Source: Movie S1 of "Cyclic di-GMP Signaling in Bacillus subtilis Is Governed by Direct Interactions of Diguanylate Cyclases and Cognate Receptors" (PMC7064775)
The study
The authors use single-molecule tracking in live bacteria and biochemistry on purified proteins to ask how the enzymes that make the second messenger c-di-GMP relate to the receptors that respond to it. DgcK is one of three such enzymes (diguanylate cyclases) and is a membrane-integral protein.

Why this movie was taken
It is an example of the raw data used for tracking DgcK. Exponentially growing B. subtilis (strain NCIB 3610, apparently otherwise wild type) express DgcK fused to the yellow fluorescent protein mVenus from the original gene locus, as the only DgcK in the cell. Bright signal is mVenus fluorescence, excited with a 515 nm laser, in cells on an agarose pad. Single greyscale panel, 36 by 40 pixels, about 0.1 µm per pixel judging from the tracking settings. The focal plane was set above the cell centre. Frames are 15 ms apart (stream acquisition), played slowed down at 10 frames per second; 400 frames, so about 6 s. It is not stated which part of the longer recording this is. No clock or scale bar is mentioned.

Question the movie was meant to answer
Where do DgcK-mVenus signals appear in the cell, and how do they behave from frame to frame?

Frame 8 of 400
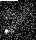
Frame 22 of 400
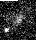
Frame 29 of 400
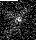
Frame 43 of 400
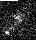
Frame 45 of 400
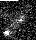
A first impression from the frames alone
Low-level DgcK dwells at two preferred sites, one pole and mid-cell, instead of roaming the whole membrane. Frames: nearly all strong compact DgcK-mVenus spots lie in one polar cap or at mid-cell, about 1.8 µm apart. They stay within 0.1-0.2 µm for 0.1-0.3 s (for example 8-27, 68-78, 129-139, 150-159, 281-289), and both sites are lit together at 68-74, 87 and 155-158. Established: a membrane protein diffusing at the free rates used in the notes would move further, and overproduced DgcK and its receptor YdaK cluster at poles and septa (PMC5422440). Inference: the enzyme at its own expression level may be held where a receptor sits, so c-di-GMP could be made next to its target and need not fill the cell. Holding at two distant sites by so few molecules suggests a real binding partner, though no receptor is labelled.

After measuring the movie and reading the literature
Enzyme lingers at cell ends and division site
In one clip of one small cell group, the rare membrane enzyme DgcK makes its long stops at one cell end and at what is probably the junction between two sister cells, a preference for poles and septa that the source paper already reports.

DgcK is a membrane enzyme present at about six copies per cell. The first reader saw it linger at one pole and at mid-cell, rather than roam. What cannot be tested comes first: there is no second DgcK movie, no membrane dye, no labelled receptor and no anchor-only control, so neither repetition nor cause can be settled here.

The lingering is real. Of 160 bright compact spots, 155 fall at the two sites, and so do all 13 tracks of four or more frames. Artificial spots of that brightness are found everywhere along the rod. "Instead of roaming" is too strong, though. With looser detection 34 of 243 spots in the rod lie elsewhere, mostly in the upper cell, and one of 14 or three of 16 tracks, depending on linking, lie or travel outside the two sites. Faint fast molecules are mostly invisible.

The anatomy needs relabelling. Averaging the frames shows another cell touching the rod at the central site. Fig. 8A shows cells in the same Y shape, with tracks at the same two places, and draws the rod as two cells end to end. The "mid-cell" band is therefore probably the junction of two sisters. That these are the same cells is my inference. Of 98 junction spots, 22 lie on the third cell's side, so a few could belong to it. The site is a band: spots shift 0.62 µm across it in about two seconds, a single sequence that slow diffusion would explain.

The finding is not new. The paper states a preference for poles and septum, plots it in pooled heat maps, and argues for local handover of the messenger. An earlier study saw static septal foci of overproduced DgcK. The new parts are counts for this clip and the third cell. The clip is also a clean example: other cells in Fig. 8A carry tracks on flanks and mid-body, by eye.

On cause, the paper's mutants show that receptors influence stopping: the static fraction falls from 70 to 57% without YdaK and to 18% without DgrA. But it says that the pattern hardly changes without YdaK, against the idea that YdaK picks the sites. Individual heat-map peaks also vary between wild-type panels for the control cyclase CdaA. A general pull of poles and septa, common among membrane proteins of this bacterium, remains possible. The other movie, DgcP, shows spots along the whole rod. Verdict: real, ordinary, already reported.

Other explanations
R1. Pole/septum geometry (curvature, doubled membrane, focus) with fast molecules blurred out. Contributor 0.4; sole cause 0.1. For: faint blurred signals are 0-21% detectable; about 20% of over 200 B. subtilis membrane proteins look polar/septal; another cyclase, CdaA, is 55-59% static in wild type with no receptor dependence. Against: the upper-right pole has almost no compact spots although added ones are found there 100%; DgcK static fraction depends on receptors. Decisive test, anchor-only mVenus: not available.
R2. Central spots belong to the third cell's pole. 0.1 for some, below 0.05 for all. For: 22 of 98 junction spots lie on its side (beyond -2 px), including all late ones. Against: 57 of 98 lie on the far half; Fig. 8A gives that cell no track. Light alone cannot separate the membranes.
R3. One undivided rod with a mid-cell band. 0.08. For: no dip at the centre in the profile, though the third cell overlaps there. Against: Fig. 8A outlines two cells.
R4. Noise, drift, hot pixels, splices. Below 0.02.
R5. Directed transport across the septum. 0.05. For: the late shift is steady in one direction. Against: one event, equal to a one-dimensional D of 0.097 µm²/s, near the static D of 0.079; identity is lost in dark gaps.

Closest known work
Nearest: PMC7064775 (source; opened): same protein, native level, pole/septum preference, slow population, local-pool idea. Nothing biological is left as new. The only additions are the per-clip counts, the note that a third cell touches the central site, and the slow wandering across it (one sequence).
PMC5422440 (opened): overproduced DgcK and YdaK fusions at poles and septa; septal foci mostly static over several 100 ms. Native-level YdaK at septa/poles is cited there. Differs: DgcK overproduced, 100 ms frames.
PMC6120080 (opened): survey of over 200 membrane proteins, about 20% polar and/or septal, slow and fast populations. No DgcK claim read there.
PMC7033161, PMC6050961, PMC5635695, PMC10212136: abstracts only; polar or receptor-bound cyclases and local signalling in other bacteria.

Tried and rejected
Hot pixels, drift, repeated frames: rejected. Detector blindness between the sites: rejected for bright compact spots, not for faint blurred ones. Looser thresholds and linking: weakened the exclusivity claim, 1-3 of 14-16 tracks elsewhere. Directed sweep: explained by slow diffusion. Finding a septum in the fluorescence profile: inconclusive, the third cell overlaps. Chance estimate of 6e-7 for 13 of 13: dropped, since blinking tracks are not independent and zones were chosen after seeing the data. Brightness-based copy number: not attempted because of clipping. Missing and impossible here: anchor-only control, membrane dye, labelled YdaK, mutant movies, second DgcK movie.

